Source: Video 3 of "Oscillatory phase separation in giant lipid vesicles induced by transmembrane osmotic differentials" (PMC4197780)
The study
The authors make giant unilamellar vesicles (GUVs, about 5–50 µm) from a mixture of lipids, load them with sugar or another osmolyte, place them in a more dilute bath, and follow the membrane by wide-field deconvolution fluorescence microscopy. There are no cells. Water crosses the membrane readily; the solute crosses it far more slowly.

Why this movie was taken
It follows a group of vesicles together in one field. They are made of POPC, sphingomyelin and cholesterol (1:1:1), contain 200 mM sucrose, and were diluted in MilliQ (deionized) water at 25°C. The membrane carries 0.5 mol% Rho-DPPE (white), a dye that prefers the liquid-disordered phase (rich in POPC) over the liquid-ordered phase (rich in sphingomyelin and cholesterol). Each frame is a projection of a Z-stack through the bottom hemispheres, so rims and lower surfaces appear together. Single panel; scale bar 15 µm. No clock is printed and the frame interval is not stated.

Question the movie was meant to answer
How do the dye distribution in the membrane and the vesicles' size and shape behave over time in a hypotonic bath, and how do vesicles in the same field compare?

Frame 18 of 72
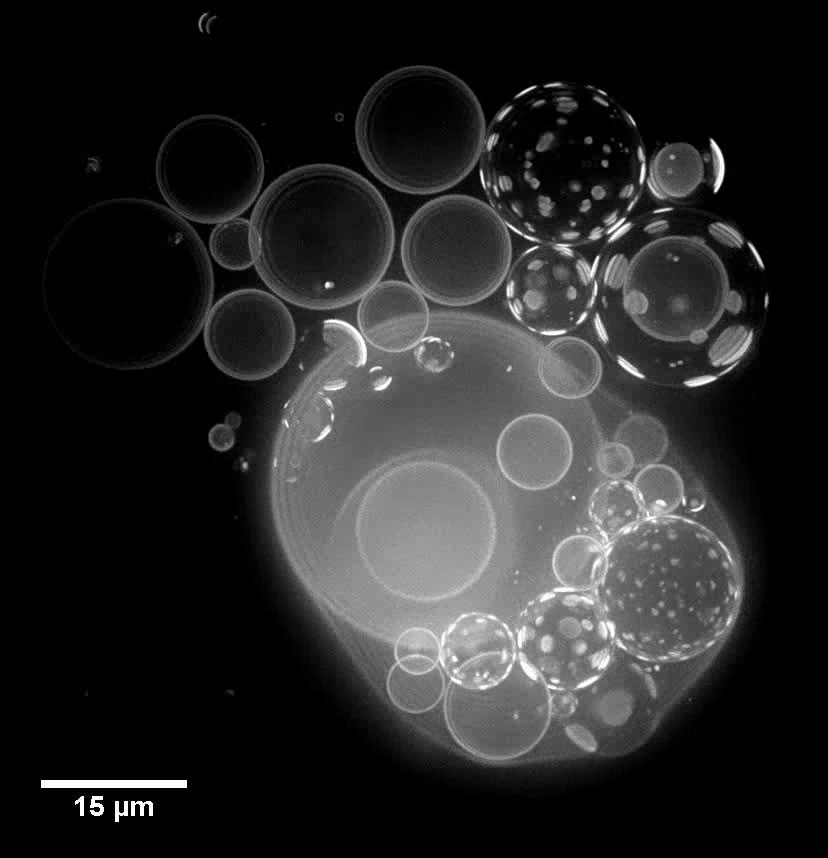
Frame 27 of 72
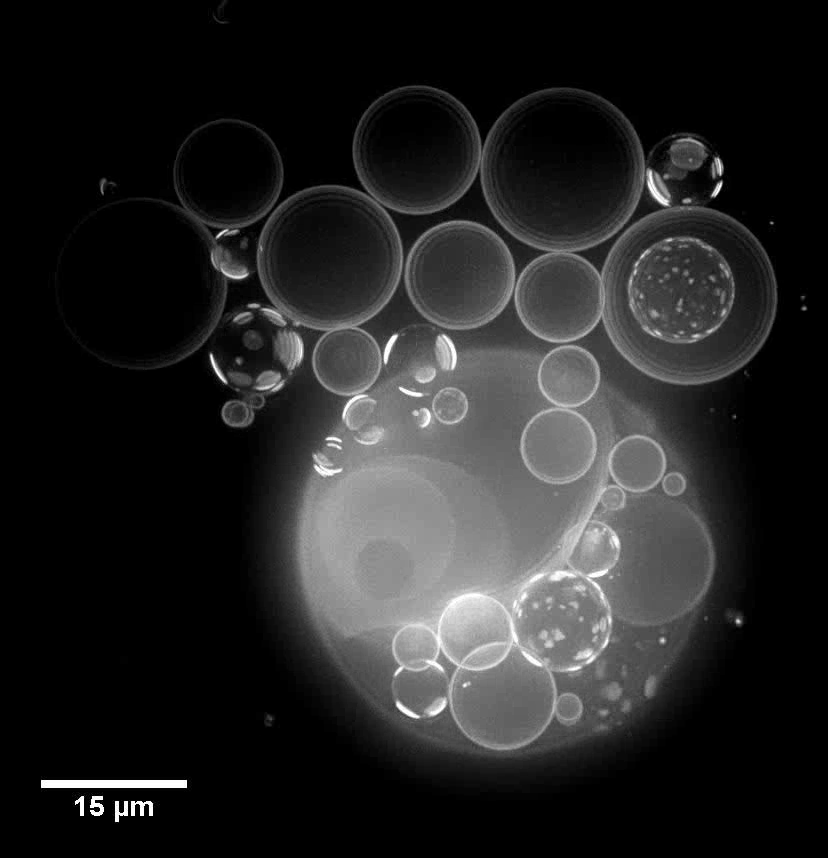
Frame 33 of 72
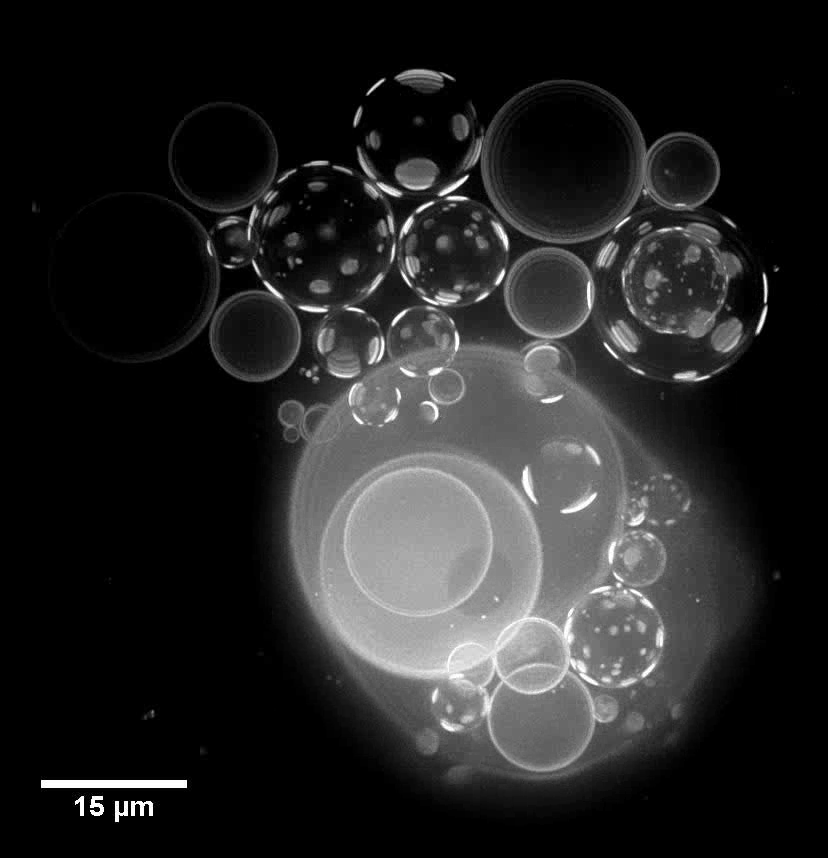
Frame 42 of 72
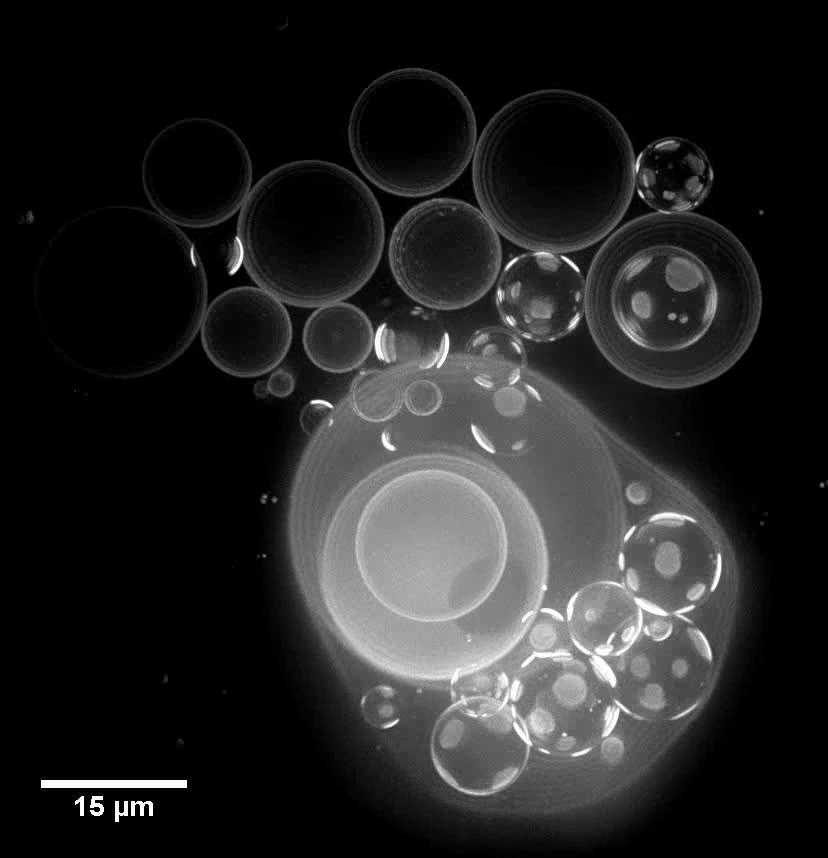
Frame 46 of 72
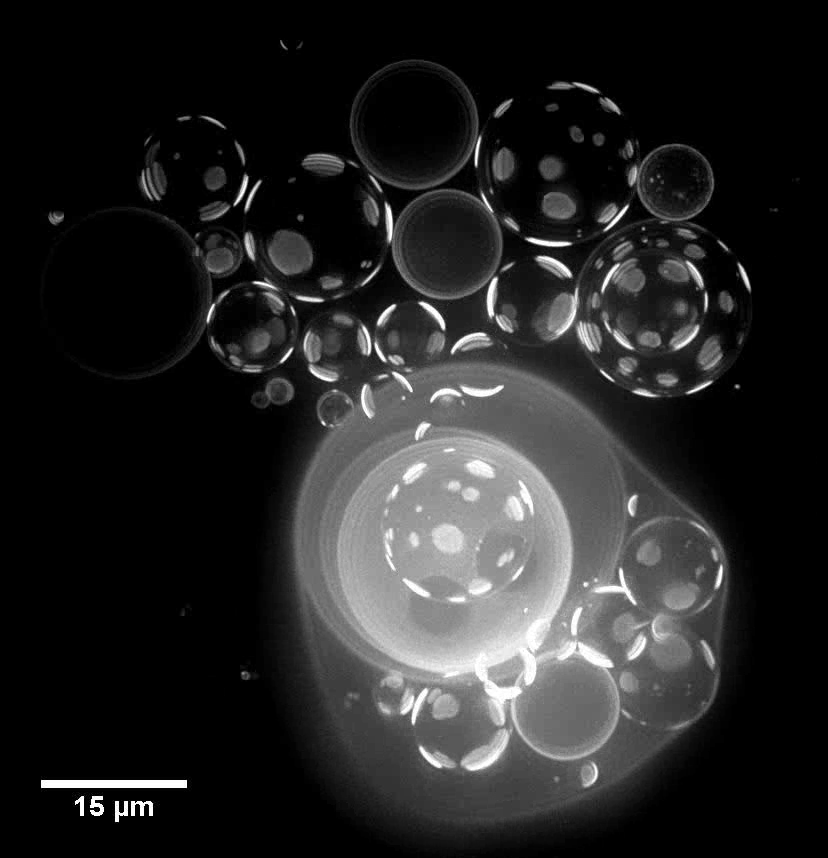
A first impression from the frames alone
The innermost vesicle cycles repeatedly while the membrane enclosing it never visibly separates and ends up slack. Frames: the innermost vesicle separates by frames 15, 25, 45, 49 and 65 and clears between these (e.g. 17, 27, 61, 72). The membrane around it shows no POPC-rich patches in the sampled frames and is egg-shaped from 65. Knowledge: a closed guest needs a more dilute solution outside it to swell, and here that is its host's lumen. Inference: a host with no visible cycle is an odd source of continuing dilution. A long-lived opening or leak in the enclosing membrane would explain all three features at once: bath-like lumen, no tension (so no domains), and loss of the spherical shape. Other explanations are a different composition, slow passive water balance, or a guest that only overlaps its host in projection.

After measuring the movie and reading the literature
Enclosing vesicle shows dark patches while guest cycles
In the one nested pair examined, the inner vesicle formed bright patches five times, and the vesicle around it was not featureless but carried large dark patches for about three minutes, so the movie gives no reason to suppose a permanent leak, although no leak test was made.

What could not be tested comes first. The file has no bath tracer, full z-stack, volume record or second phase marker, so enclosure, leak, tension and phase identity are inferred. Everything below concerns one nested pair.

The claim was that an inner vesicle cycles while the one around it never separates and ends up slack, suggesting a lasting leak. The cycling is real: five onsets of fine bright patches, at frames 15, 24, 45, 49 and 64. The late shape change is probably real: axis ratio is 1.10-1.17 in 9 of 9 frames 64-72, against at most 1.06 in 30 of 31 frames 33-63. Frames 29-32 also give 1.08-1.10, through poor fits, and projected area barely changes.

'Never visibly separates' does not hold. The reader looked for bright patches. With contrast raised, large round dark patches are visible from about frame 26 to 48, two together in 6 of 6 frames 43-48. They cross the guest's outline, and one enters as a lens along the enclosing rim, so they are not on the guest. Just before, at frame 3, 54 bright spots fill a circle larger than the guest seen one frame later. Dark domains in a bright membrane are the simplest reading, and 1 of 2 vesicles in Video 2 shows that contrast.

Some measurements do not help. The automatic search is clear for 44-48, but its scores for 26-42 overlap those from 49 on. Remaining brightness in the patch is about a fifth in three frames but about 0.6 in frame 44, and the drop differs over and beside the guest. The enclosing radius does not fall when the patches vanish. The early disc (4-14) cannot be assigned to a membrane.

Two coexisting patches, one lasting about three minutes, are unlike the sub-second pores in the paper. A submicroscopic leak is not excluded, but none is needed: PMC10859933 describes how water entering a mother makes enclosed daughters hypertonic. The nearest known result is the source paper's own Figure 6 and Video 8, where a daughter forms domains inside a homogeneous mother. What is left as new is that this guest stays inside through five onsets.

The egg shape may reflect volume loss or contact with the guest; neither was tested. Both losses of dark patches coincide with a guest onset, but three of five onsets have no such partner.

Verdict: observation partly correct, leak interpretation not supported, one further example of a known behaviour.

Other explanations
1. Long-lived opening in the enclosing membrane (reader's reading), about 5%; not directly tested. For: uniform and egg-shaped late; a dark disc could look like a hole. Against: two discs coexist and one lasts about 190 s, while the paper gives pores <1 s; 2 of 5 guest onsets (24, 64) occur with no visible disc; a submicroscopic leak would still be invisible.
2. Contact zone or dye-depleted adhesion patch, about 15%. For: large, round, slowly changing; incomplete depletion in frame 44. Against: two mobile patches, one entering from the side.
3. Patch on a further nested membrane rather than the encloser, about 10%. For: several overlapping outlines. Against: the lens follows the enclosing rim.
4. Guest only overlaps in projection, about 10%. Against: it lies inside the fitted outline in the frames compared, 29-72 (close to touching at 72); no z data.
5. Focus or display artefact, under 5%. Focus does change (for example 14 and 27-28), but patches have sharp edges in many other frames.
For the egg shape alone: volume loss before frame 64 (about 40%), guest contact, or both; cause not resolved.

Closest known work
Nearest: PMC4197780 (source, opened). Same: a daughter patterns inside a homogeneous mother, and asynchronous cycling. Differs: there the daughter is expelled; here the guest stays inside through 5 onsets, and the encloser carries dark patches.
PMC10859933 (opened, passages). Same: dilution of the mother's lumen drives poration of enclosed daughters. Differs: small buds and dye release, no repeated domain cycles reported in the passages read.
PMC10223986 (opened, passages): hypotonic tension induces phase separation; nothing on nested vesicles in those passages.
PMC3501477 (not opened, abstract only): nested vesicles of designed compositions.
Left as new: only the details of this one pair.

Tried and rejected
Guest radius as a swell-burst readout: the circle fit fails in many patterned frames and radius changes with focus. First disc search gave no output, rerun faster. Disc-search score as a stand-alone detector: rejected, since it overlaps between frames with and without a visible patch. Ellipse fits at 29-32 and 45 not relied on. Searches found no closer open paper. An earlier wording that the guest 'moves with' the encloser was dropped: it shifts relative to it.

